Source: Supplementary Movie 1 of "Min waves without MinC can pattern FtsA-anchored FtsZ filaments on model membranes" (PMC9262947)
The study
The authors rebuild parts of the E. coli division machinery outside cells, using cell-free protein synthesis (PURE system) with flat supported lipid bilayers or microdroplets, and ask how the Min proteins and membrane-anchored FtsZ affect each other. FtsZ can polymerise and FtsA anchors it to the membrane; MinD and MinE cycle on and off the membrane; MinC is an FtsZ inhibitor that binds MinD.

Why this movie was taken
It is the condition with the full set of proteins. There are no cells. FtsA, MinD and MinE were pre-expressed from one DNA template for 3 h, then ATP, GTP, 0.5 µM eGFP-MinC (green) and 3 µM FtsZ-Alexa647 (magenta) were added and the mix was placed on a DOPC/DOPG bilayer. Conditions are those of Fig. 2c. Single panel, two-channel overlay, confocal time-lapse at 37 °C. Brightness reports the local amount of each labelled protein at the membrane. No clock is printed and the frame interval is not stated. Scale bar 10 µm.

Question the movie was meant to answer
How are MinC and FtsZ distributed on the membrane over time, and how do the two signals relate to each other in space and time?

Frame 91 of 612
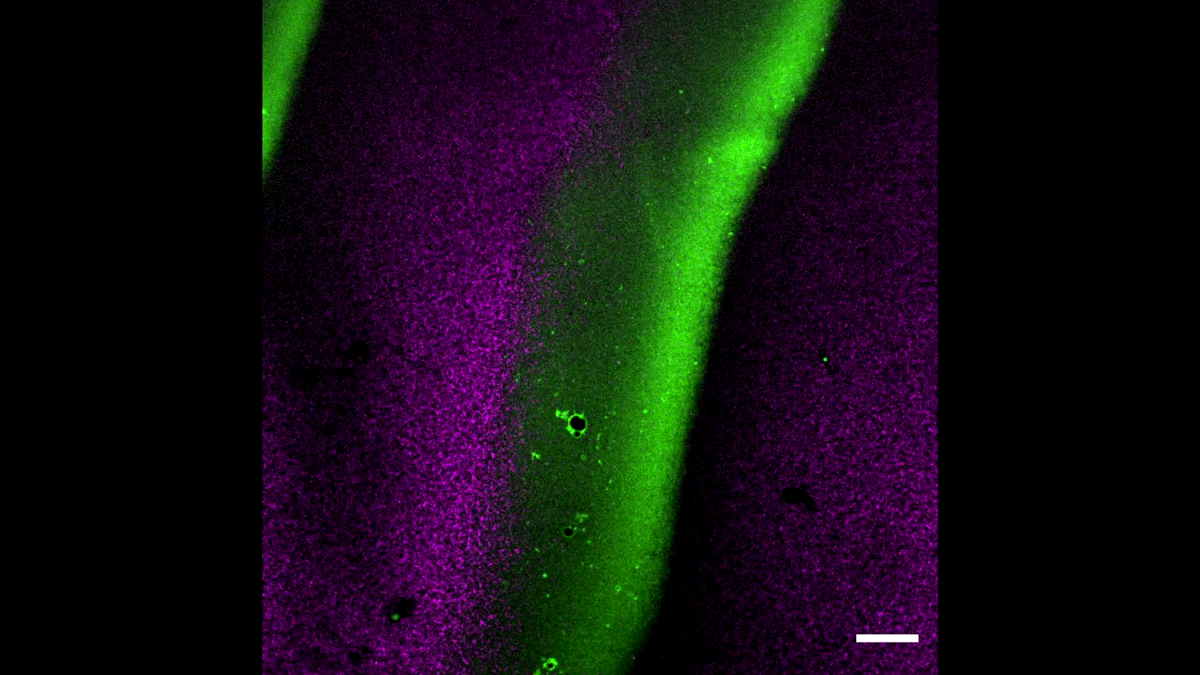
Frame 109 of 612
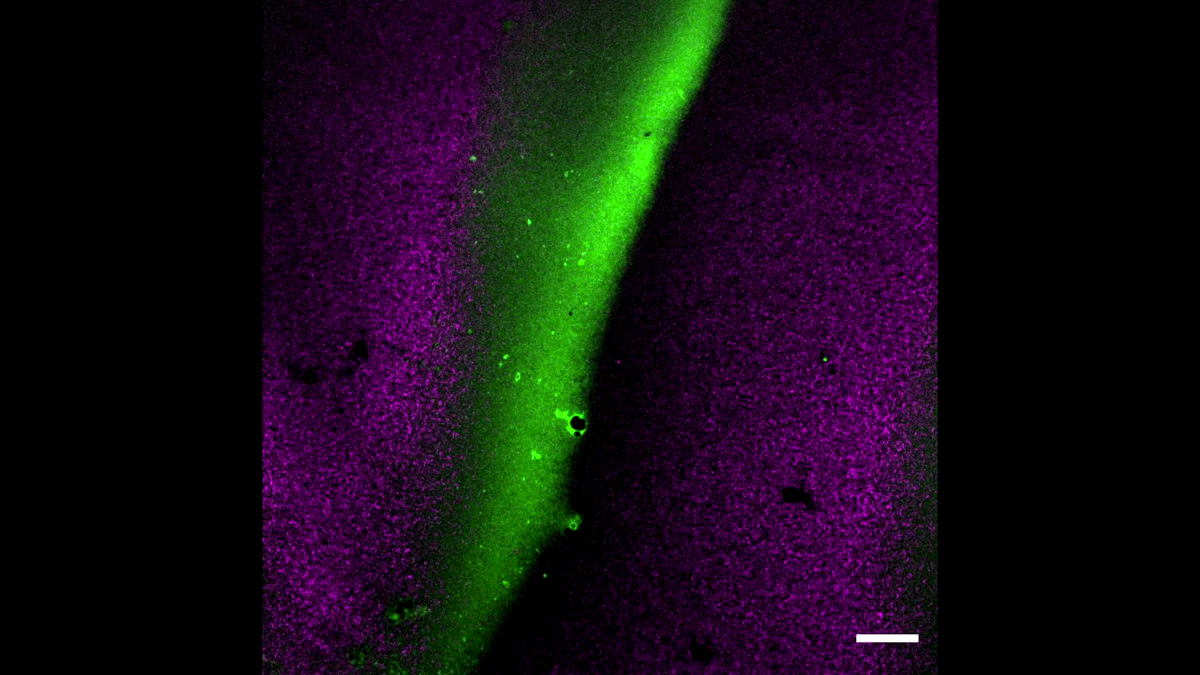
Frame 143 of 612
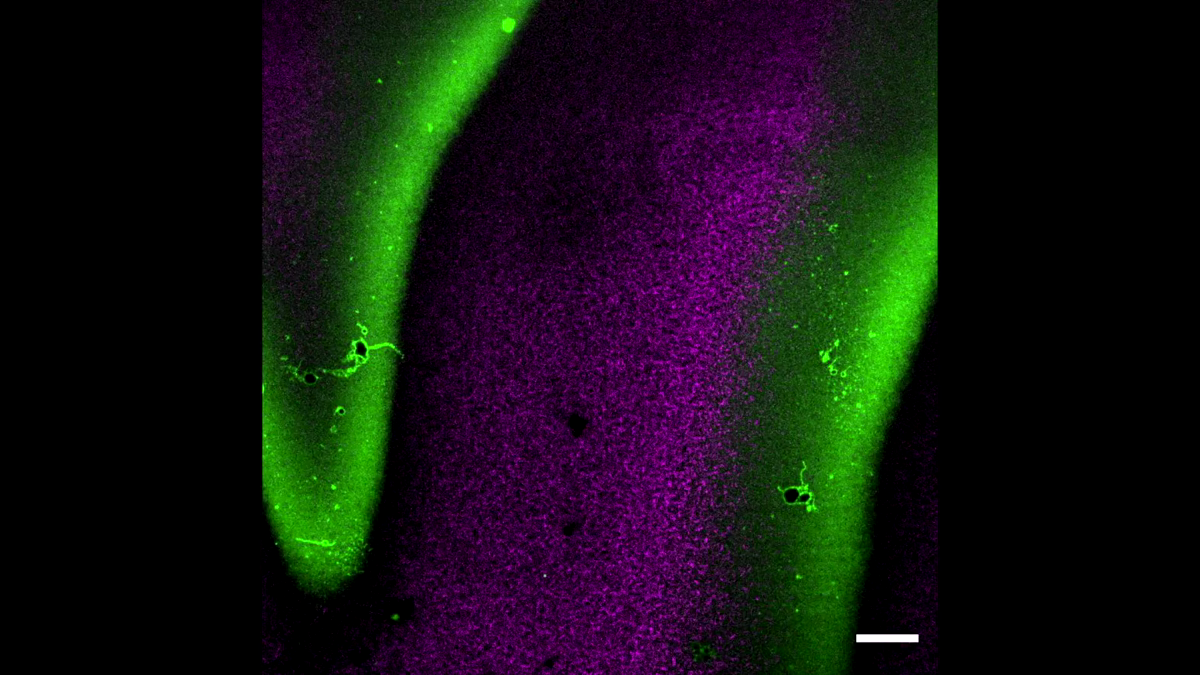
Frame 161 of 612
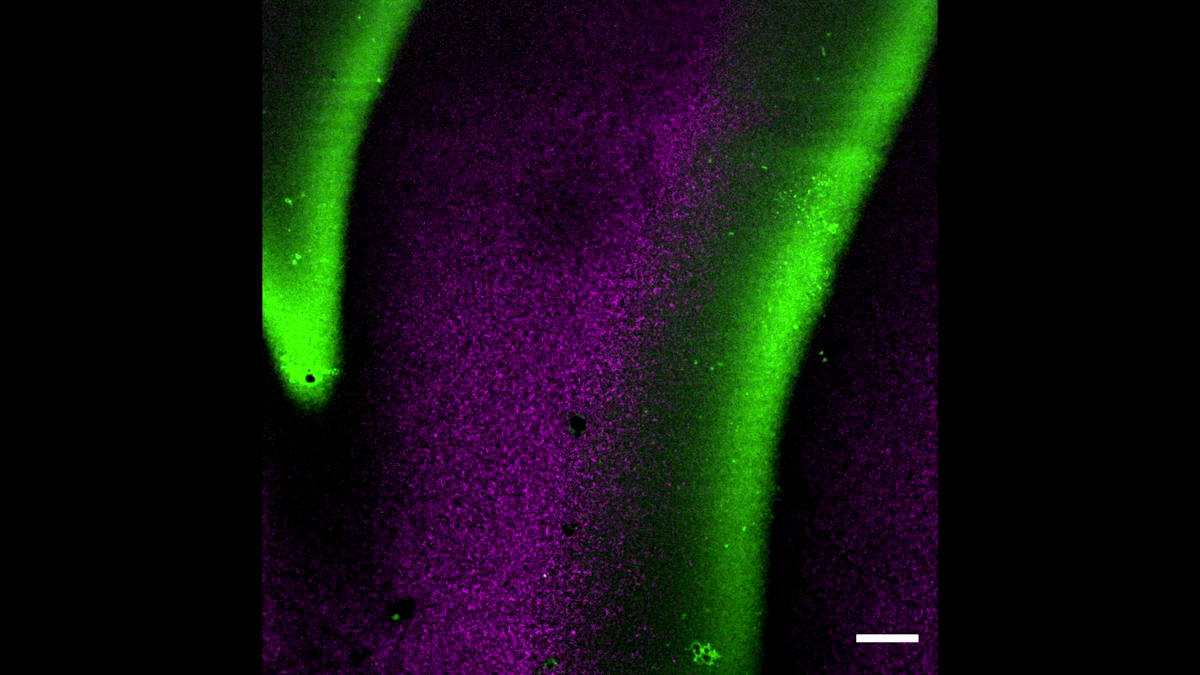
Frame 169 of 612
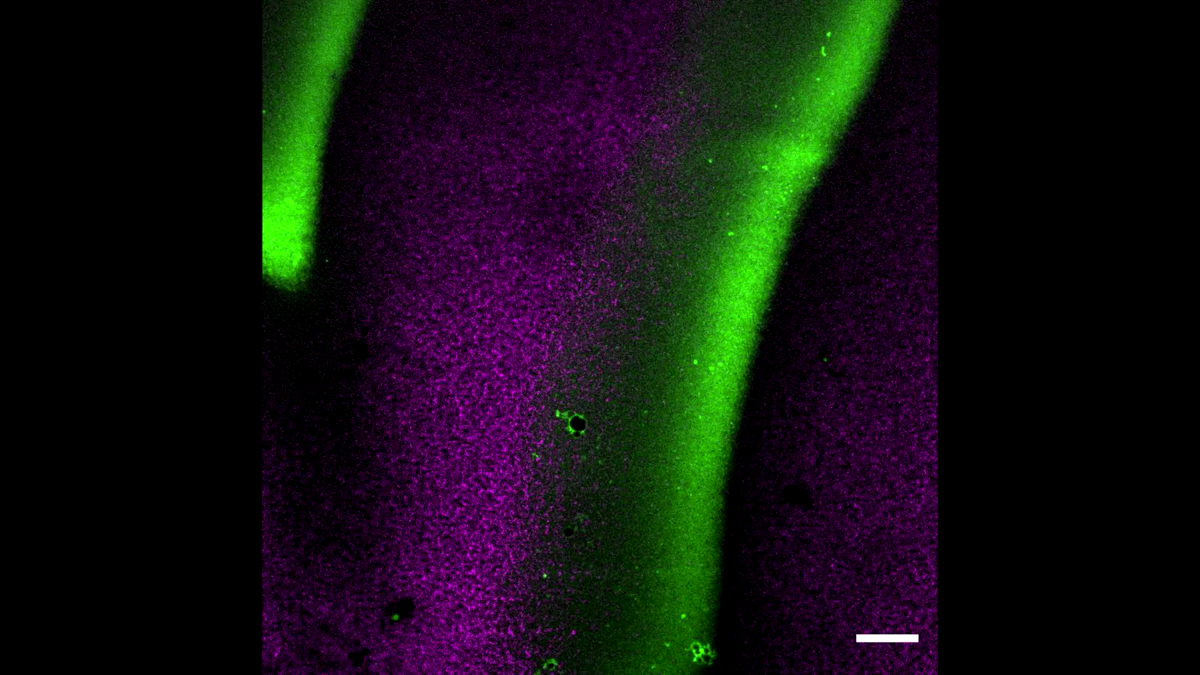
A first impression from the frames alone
MinC and FtsZ alternate with hysteresis: FtsZ is lost at very dim MinC but stays absent behind the rear, where MinC is already gone. Frames show FtsZ thinning inside the faint graded front, far ahead of the dense MinC band (91, 187, 271, 461). Just behind the sharp rear both signals are low, and FtsZ returns only about 1-2 recorded images later (297, 425, 545). The same low MinC level therefore goes with high FtsZ on one side of the wave and almost none on the other, so local MinC alone does not set FtsZ. Established: MinC inhibits FtsZ, FtsA anchors FtsZ, and MinE releases MinD. Inference: the bare zone may be slow FtsZ nucleation, FtsA that was itself displaced and must rebind, or residual unlabelled MinE or MinD. The gap width scaling with local rear speed, including behind the fast closed end, favours a time delay over a fixed distance.

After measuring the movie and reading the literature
FtsZ refills slowly after each Min wave
Each passing Min wave strips FtsZ from the membrane, and in this film FtsZ then creeps back over tens of seconds although the inhibitor has already gone, so the same low MinC level goes with little FtsZ just behind a wave and much FtsZ just ahead of the next.

The reported asymmetry is real in this field. The movie has 61 distinct images over five and a half Min cycles. Comparing places with the same MinC (10-20% of local peak), FtsZ was higher ahead of the wave than behind it in 6 of 6 waves and 35 of 35 row bands. Ahead of a wave FtsZ is at its maximum; it falls as the faint graded front arrives and is half gone when MinC reaches about a fifth of its peak. At the rear MinC disappears within half an image, while FtsZ is at its lowest, about 7%. The blackness is partly display clipping, but the loop also appears in the authors' own profile.

Two details change. There is no waiting period: FtsZ climbs within about a quarter to half an image, reaches half at about 2.4 images, and is still rising when the next wave comes. And although present MinC does not set FtsZ, local Min history is enough: a one-variable model with steady arrival and Min-dependent loss gives the loop, and a single-valued curve does not. The real trench is slightly deeper than that model.

The preference for time over distance holds. Across local tiles, time to half recovery hardly depends on wave speed in 5 of 5 waves. It is not a perfect clock: coarse bins recover to 30% later in fast areas in 4 of 5 waves, recovery quickens during the film, and the closed end is slower.

The condition without MinC is the most informative. In Movie 3, with MinD labelled, the loop is present in 2 of 2 waves, and in Movie 4 at 5 of 5 spots, behind rears where MinD has already gone. Neither MinC nor lingering MinD is therefore needed for a loop of this kind. Without FtsA, FtsZ instead rides with MinC (Movie 2).

The simplest account, inferred, is that the wave strips FtsA-anchored FtsZ and the layer rebuilds slowly. Whether FtsA rebinding or FtsZ assembly limits this is untested. Lingering MinE, known to gather at the rear, and lateral pushing, seen for other cargo, are not excluded as contributors.

The source text describes only anticorrelation, but Figs 2d and 3d plot the asymmetric ramp and Fig. S3a shows it in a standing patch. The finding is already on the page, though unremarked. What is added is timing, speed scaling and sufficiency of slow refill: a modest kinetic footnote, expected for a slow binder swept by a faster oscillator.

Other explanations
- Residual MinE at the wave rear. For: MinE trails MinD in Min waves; recovery starts slightly late in Movie 1. Against: no plateau, and the ramp lasts tens of seconds. Never labelled here, so not excluded: about 15% minor contributor, about 5% main cause.
- Residual MinD. Against: labelled MinD is low in the gap in Movies 3 and 4, and the loop persists. Under 5%; assumes the 100 nM tracer reports all MinD.
- Lateral pushing and return flow of membrane protein. For: FtsZ rises somewhat faster just before the front; MinDE pushes tightly bound cargo. Against: a local model fits. About 20% as part of the process; not tested.
- Display clipping, bleed-through, repeated frames. For: clipping darkens the trench. Against: the loop is in the paper's split-channel profile and in Movie 3, where the FtsZ floor is about 20%. Under 3% for the loop itself.
- Fixed-distance shadow. Against: tile slopes near 0, not -1, in 5 of 5 waves. Under 5%.

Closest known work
- PMC9262947 (source, opened): nearest. Same data; loop plotted in Figs 2d and 3d but not named, timed or related to speed. Left as new: recovery time, its near independence of speed, and that slow refill alone suffices.
- PMC6158289 (Ramm 2018, opened, passages): MinDE alone makes generic membrane proteins counter-oscillate; mCh-MTS is 'perfectly anticorrelated', while tightly bound streptavidin accumulates at the rear of the wave in compartments. Same: displacement without MinC, anchor-dependent asymmetry. Differs: FtsA-FtsZ is lowest at the rear and refills slowly.
- PMC6803595 (review, opened, passages): MinE accumulates at the wave rear; bears on the MinE rival.
- PMC4215534 (opened, searched): MinE trails MinD; no FtsZ lag found.
- PMC9569390 (opened, searched): five proteins in vesicles; the delay reported is Min onset after FtsZ mesh formation, not refill behind a wave.
- Arumugam 2014 and Martos 2015 are cited but were not read, so prior timing of FtsZ recovery there cannot be ruled out.

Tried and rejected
Row-wise rear tracking was replaced by per-pixel rear-time maps because horizontal speed mixes front angle with real speed; one attempt crashed on missing values. In a check the fastest speed bin has empty time bins and the slowest Movie 3 bin covers the spiral core and seams; both ignored. Red was not used for FtsZ because the green look-up colour adds about 0.28 of green to red. Fitted rate constants are not reported as results (degenerate). The 20% and 30% times are more affected by clipping than half recovery. Not runnable from these files: FtsA and MinE labelling, dose changes, raw channels.

